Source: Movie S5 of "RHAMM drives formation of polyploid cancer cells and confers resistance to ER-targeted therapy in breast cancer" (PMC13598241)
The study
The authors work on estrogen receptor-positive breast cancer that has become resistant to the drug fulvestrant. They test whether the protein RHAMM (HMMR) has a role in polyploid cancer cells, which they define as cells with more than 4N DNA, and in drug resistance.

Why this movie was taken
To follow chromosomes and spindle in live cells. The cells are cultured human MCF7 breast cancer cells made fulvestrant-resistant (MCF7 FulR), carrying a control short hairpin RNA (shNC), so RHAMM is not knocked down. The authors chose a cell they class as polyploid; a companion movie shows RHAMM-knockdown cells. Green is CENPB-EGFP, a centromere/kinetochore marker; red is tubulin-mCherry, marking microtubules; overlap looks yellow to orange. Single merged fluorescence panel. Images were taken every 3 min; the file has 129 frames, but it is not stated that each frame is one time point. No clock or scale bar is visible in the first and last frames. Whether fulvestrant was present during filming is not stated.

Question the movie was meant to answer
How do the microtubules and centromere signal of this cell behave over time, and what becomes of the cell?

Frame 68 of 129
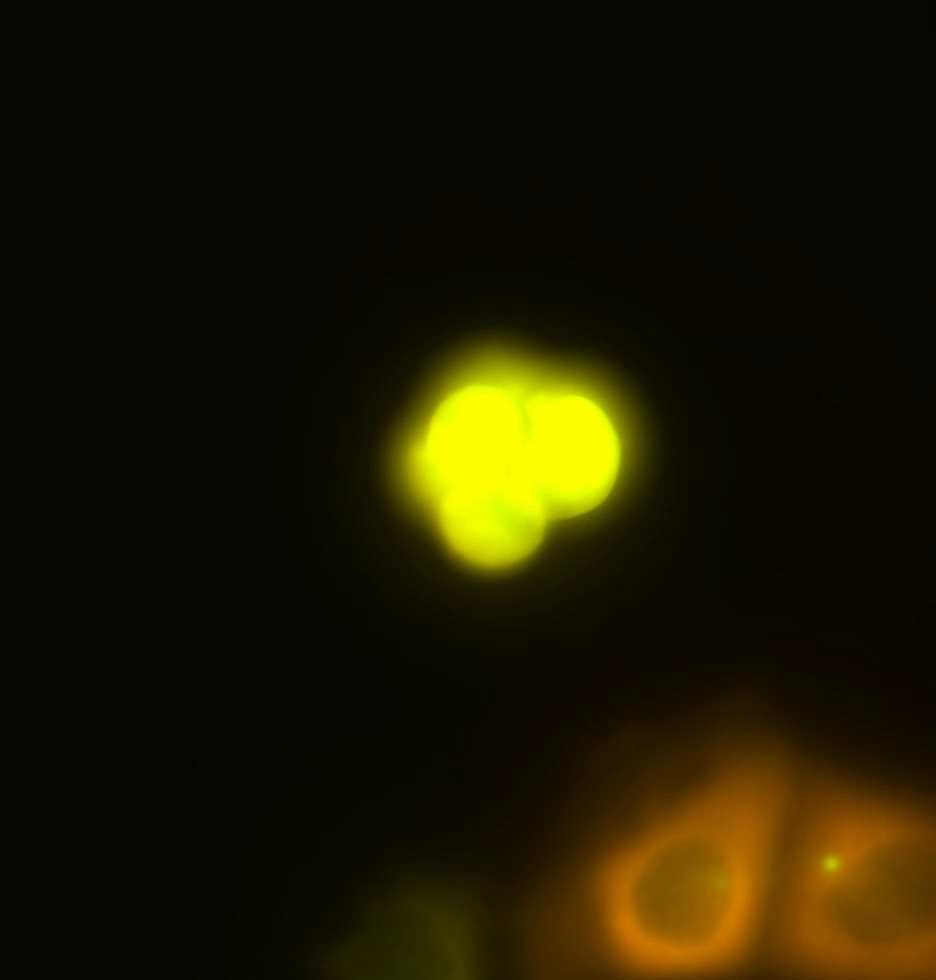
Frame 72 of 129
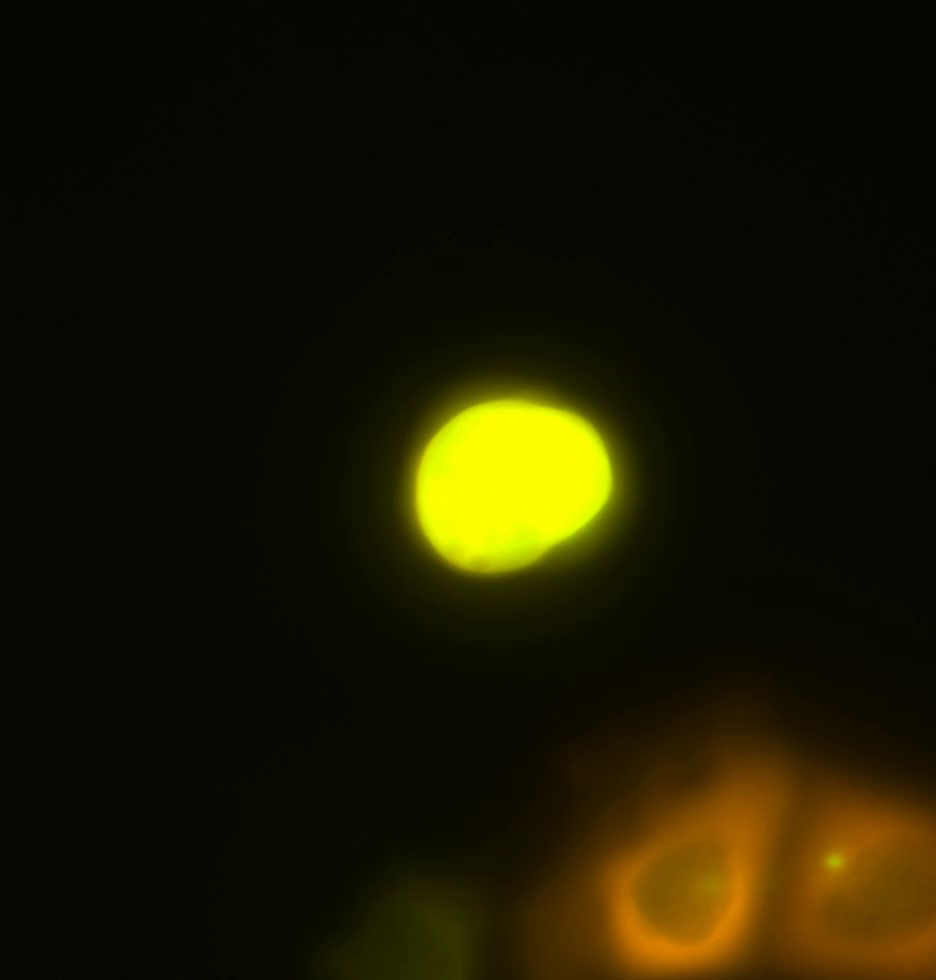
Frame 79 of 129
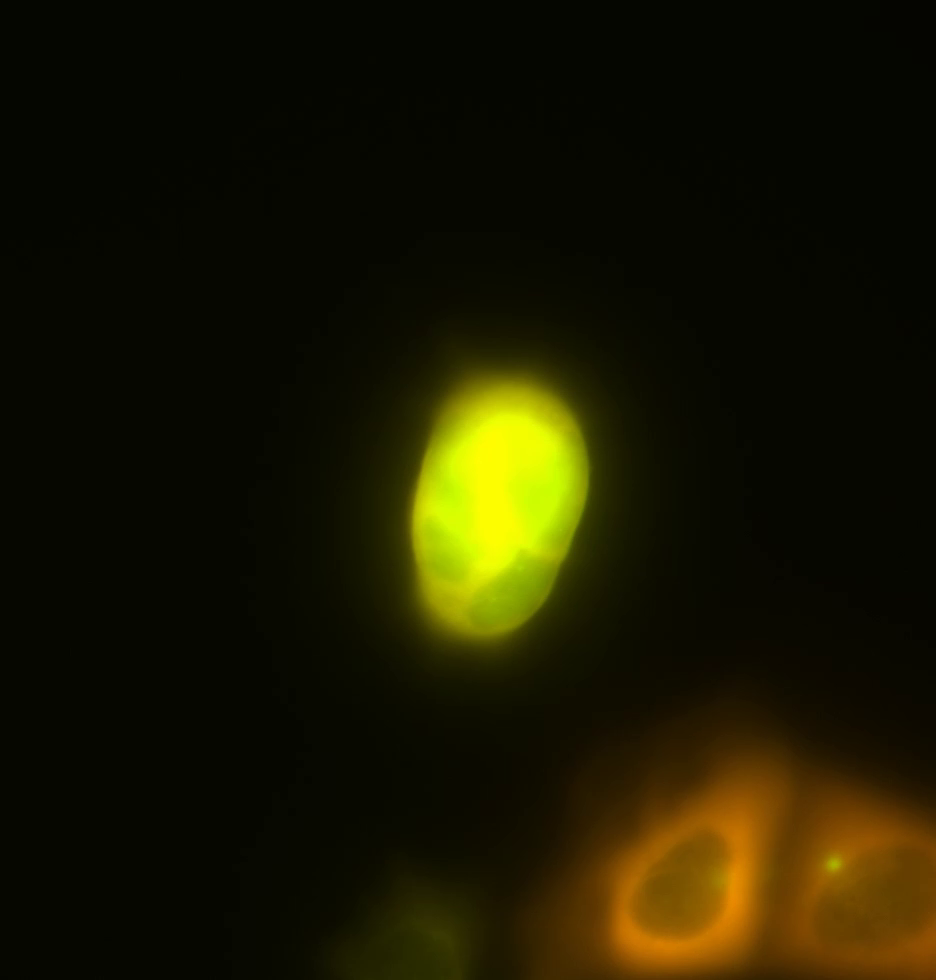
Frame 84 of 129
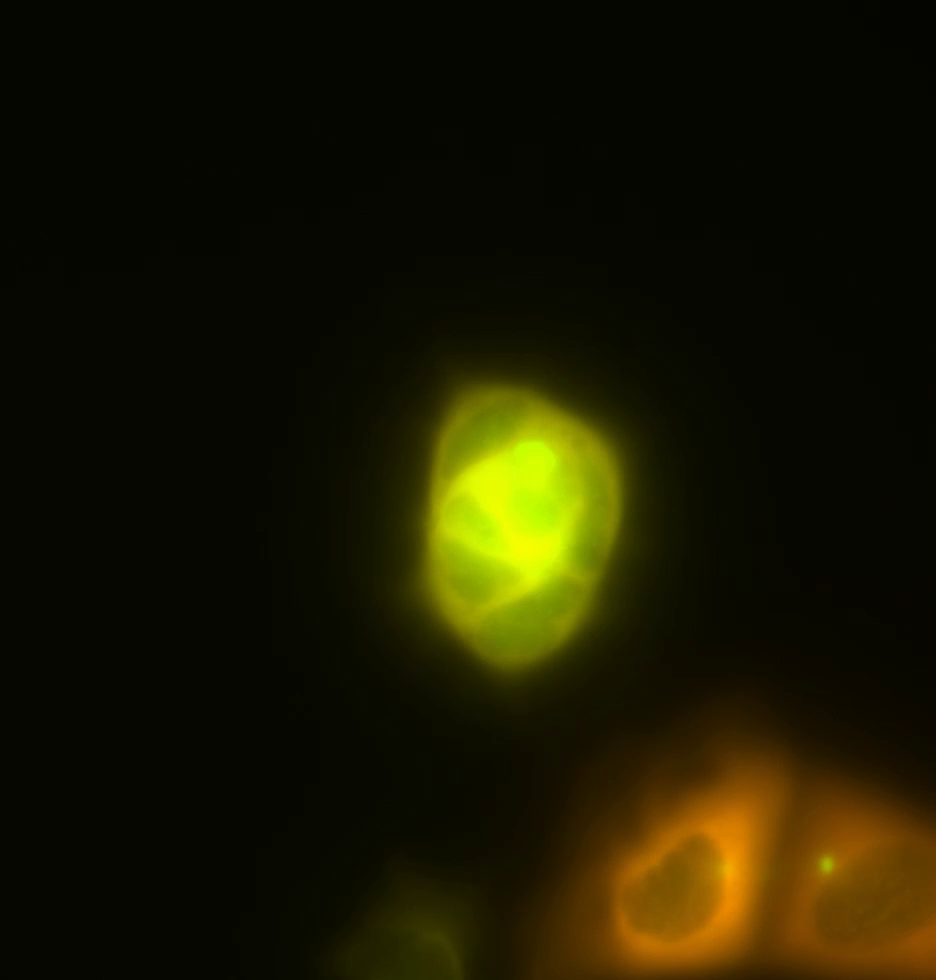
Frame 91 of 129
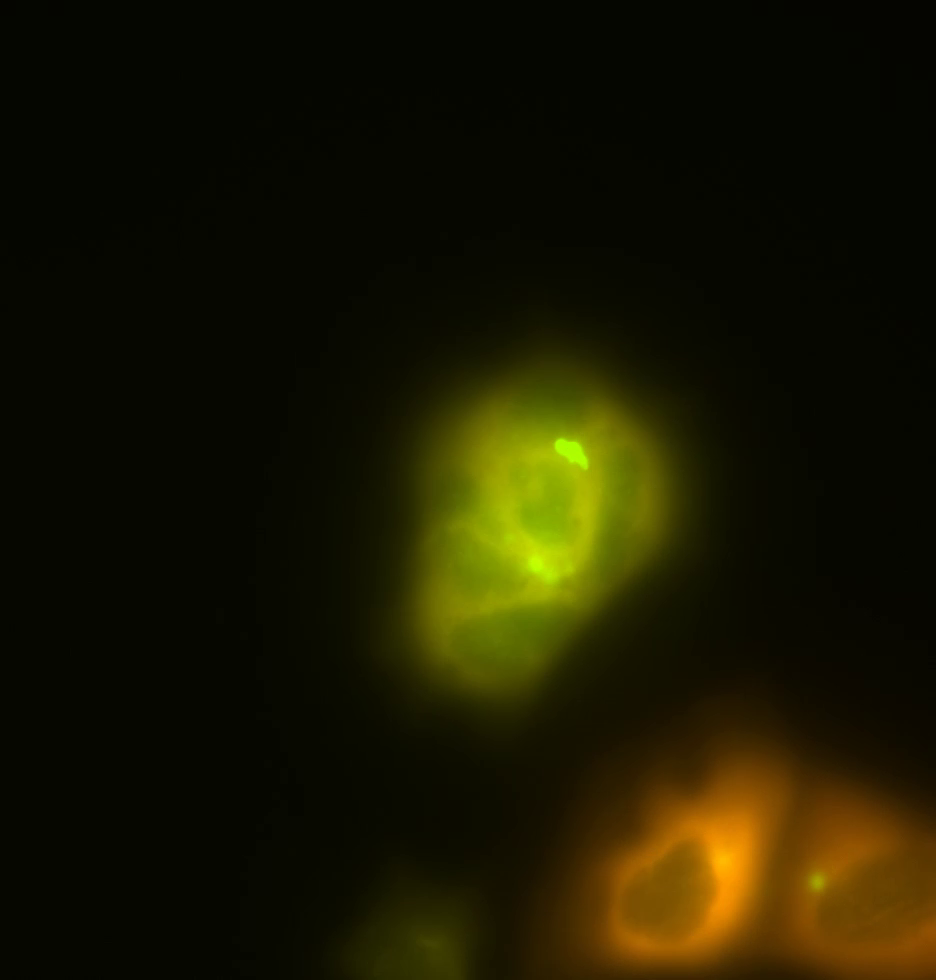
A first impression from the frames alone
CENPB-EGFP rises relative to tubulin-mCherry around cleavage, then falls back during respreading. Frames: before rounding and during the early round phase, the cell body or its unsaturated rim is weighted toward tubulin-mCherry. From cleavage (66) through about 92 the balance tips to CENPB-EGFP, including in cytoplasm, and it returns toward mCherry by 113-129. The neighbour stays mCherry-dominated, which argues against a lamp or display change. The shift persists while the cell is flat, so rounding alone does not explain it. The notes treat the reporters as changing together. Inference: possible causes are release of EGFP from chromatin or aggregates, a pH change (EGFP is more acid-sensitive than mCherry), selective mCherry bleaching with later recovery, or reporter turnover after mitosis. Saturation limits the evidence between 22 and 65.

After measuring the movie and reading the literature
Red tubulin tag fades through one long division
In one multinucleated cancer cell, the red tubulin label lost about a third of its brightness over a long abnormal division while the green label lost about a fifth, and the red then partly came back, so the green centromere label only seemed to rise.

Limits first. The full rise and return was seen in 1 of 1 cell followed through division in S5. In the only other movie with these labels, 1 of 3 round cells shows a modest rise, one is essentially flat over about 45 frames of division and one has no consistent trend. Raw unsaturated data, swapped tags and a synthesis block are needed to identify the cause, and none is available.

What is seen. In matched, unsaturated pixels of the main cell the green-to-red ratio falls to 0.833 at frame 37, climbs smoothly to 1.080 at 94 and returns to 0.910 at 129. The climb starts about 25 frames before cleavage. Relative to frame 18, red at frame 91 is 0.64-0.65 and green 0.78-0.81 with four different masks. CENPB-EGFP does not rise; tubulin-mCherry falls more. Red then recovers by 18-29% and green by 1-7%, depending on the mask.

Two interphase neighbours drift down in ratio while the main cell climbs, which argues against lamp or display change. They are not perfect controls: one rises about 7% from frame 80 to 110. Geometry is not excluded, but the ratio ignores rounding and cleavage and keeps changing while the cell is flat. Release from chromatin or aggregates is unlikely: cytoplasm and nuclei shift together and puncta hold at most about 1% of green. Published mitotic acidification would push the ratio the other way.

What is inferred. I favour reporter turnover exposed by a long mitosis, at about 45%: reduced synthesis lets the faster-lost label fall further and be refilled later. A model stopping both syntheses fits better than one stopping red alone (rms 0.011 and 0.020), but this is one cell with autocorrelated points. Published work supports reduced growth and synthesis in mid-mitosis, while partial translation and stable mRNA, the late red recovery and the flat S6 cell count against a simple shut-off. Tubulin-specific control stays possible.

The green label is also unusual here: nuclear with many dots in S6, but diffuse in cytoplasm with a few clumps in the S5 main cell, so it is a poor centromere readout in this cell.

The source text, movie legends, Methods and supplement pages 3-5 report no such measurement. Main Fig. 3H could not be opened. The finding is mainly a caution against reading colour as centromere biology.

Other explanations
1. Change specific to this cell's tubulin reporter, such as tubulin autoregulation or altered tubulin stability (about 20%). FOR: red alone clearly recovers; cell 1 in S6 does not show the rise. AGAINST: green falls too; the red-only model fits worse; the tag position is not stated and tubulin was not measured. Not excluded.
2. Optics and geometry: height, focus, chromatic shift, out-of-focus light (about 20%). FOR: widefield, one cell, centre clipped, n1 also shifts by about 7% as it changes shape, bright neighbours disturb rims in S6. AGAINST: no ratio step at rounding or cleavage; peak at 94 when nearly flat; ratio keeps falling while flat (97-129); seen at matched brightness. Absolute losses are less secure than the ratio.
3. pH (about 5%). PMC10281514 reports acidification during mitosis and recovery in daughters, which predicts the opposite sign.
4. Release of EGFP from chromatin or aggregates (about 3%). AGAINST: nuclei dark beforehand, no step at rounding, puncta at most about 1% of green and not shrinking, green total falls.
5. Display, lamp or codec change (about 4%). AGAINST: neighbours move the other way from 40 to 80. The small encoder steps cannot give a smooth 30% rise.
6. mCherry dark-state recovery alone (about 3%). AGAINST: neighbours' red does not fall under the same exposure during the rise.

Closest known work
Nearest: PMC6534395, Mammalian cell growth dynamics in mitosis (opened, passages). Same: growth and protein synthesis fall in mid-mitosis and arrest. Differs: mass and translation assays, not two fluorescent reporters; mostly mouse lymphoblasts. What is left as new: only this one cell's unequal loss and red recovery.
PMC3772928 (opened, passages): two-colour readout of synthesis in single mitotic cells; a designed cyclin B reporter with checked bleaching.
PMC13187299 (opened, passages): mRNA stabilised and translation partly attenuated in prolonged mitosis; limits the explanation.
PMC10281514 (opened, passages): green/red ratio change through mitosis from pH; opposite direction.
PMC12148025 (opened, passages): EGFP and mCherry bleaching half-lives 23 s and 21 s in its set-up.
PMC10403363, PMC11570694 (not opened; search results only): tubulin autoregulation, a lead for rival 1.

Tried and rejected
Far-halo light as a proxy for clipped totals: rejected, follows cell edge distance and encoder steps. Totals in frames 22-87: rejected for clipping. First S6 rim tracker before frame 45: rejected, it picked different cells; replaced by per-cell boxes, which turned "weak support" into 1 of 3. S6 cell 3 rim before 66: selector mixes nucleus and neighbours. Neighbour boxes at 129: rejected, n1 has moved out of its box and into that of n2. Red-only synthesis stop: fits worse. Red bleed-through as the whole green signal: rejected, G/R differs between cells in one frame (about 0.6 and 0.9-1.1).

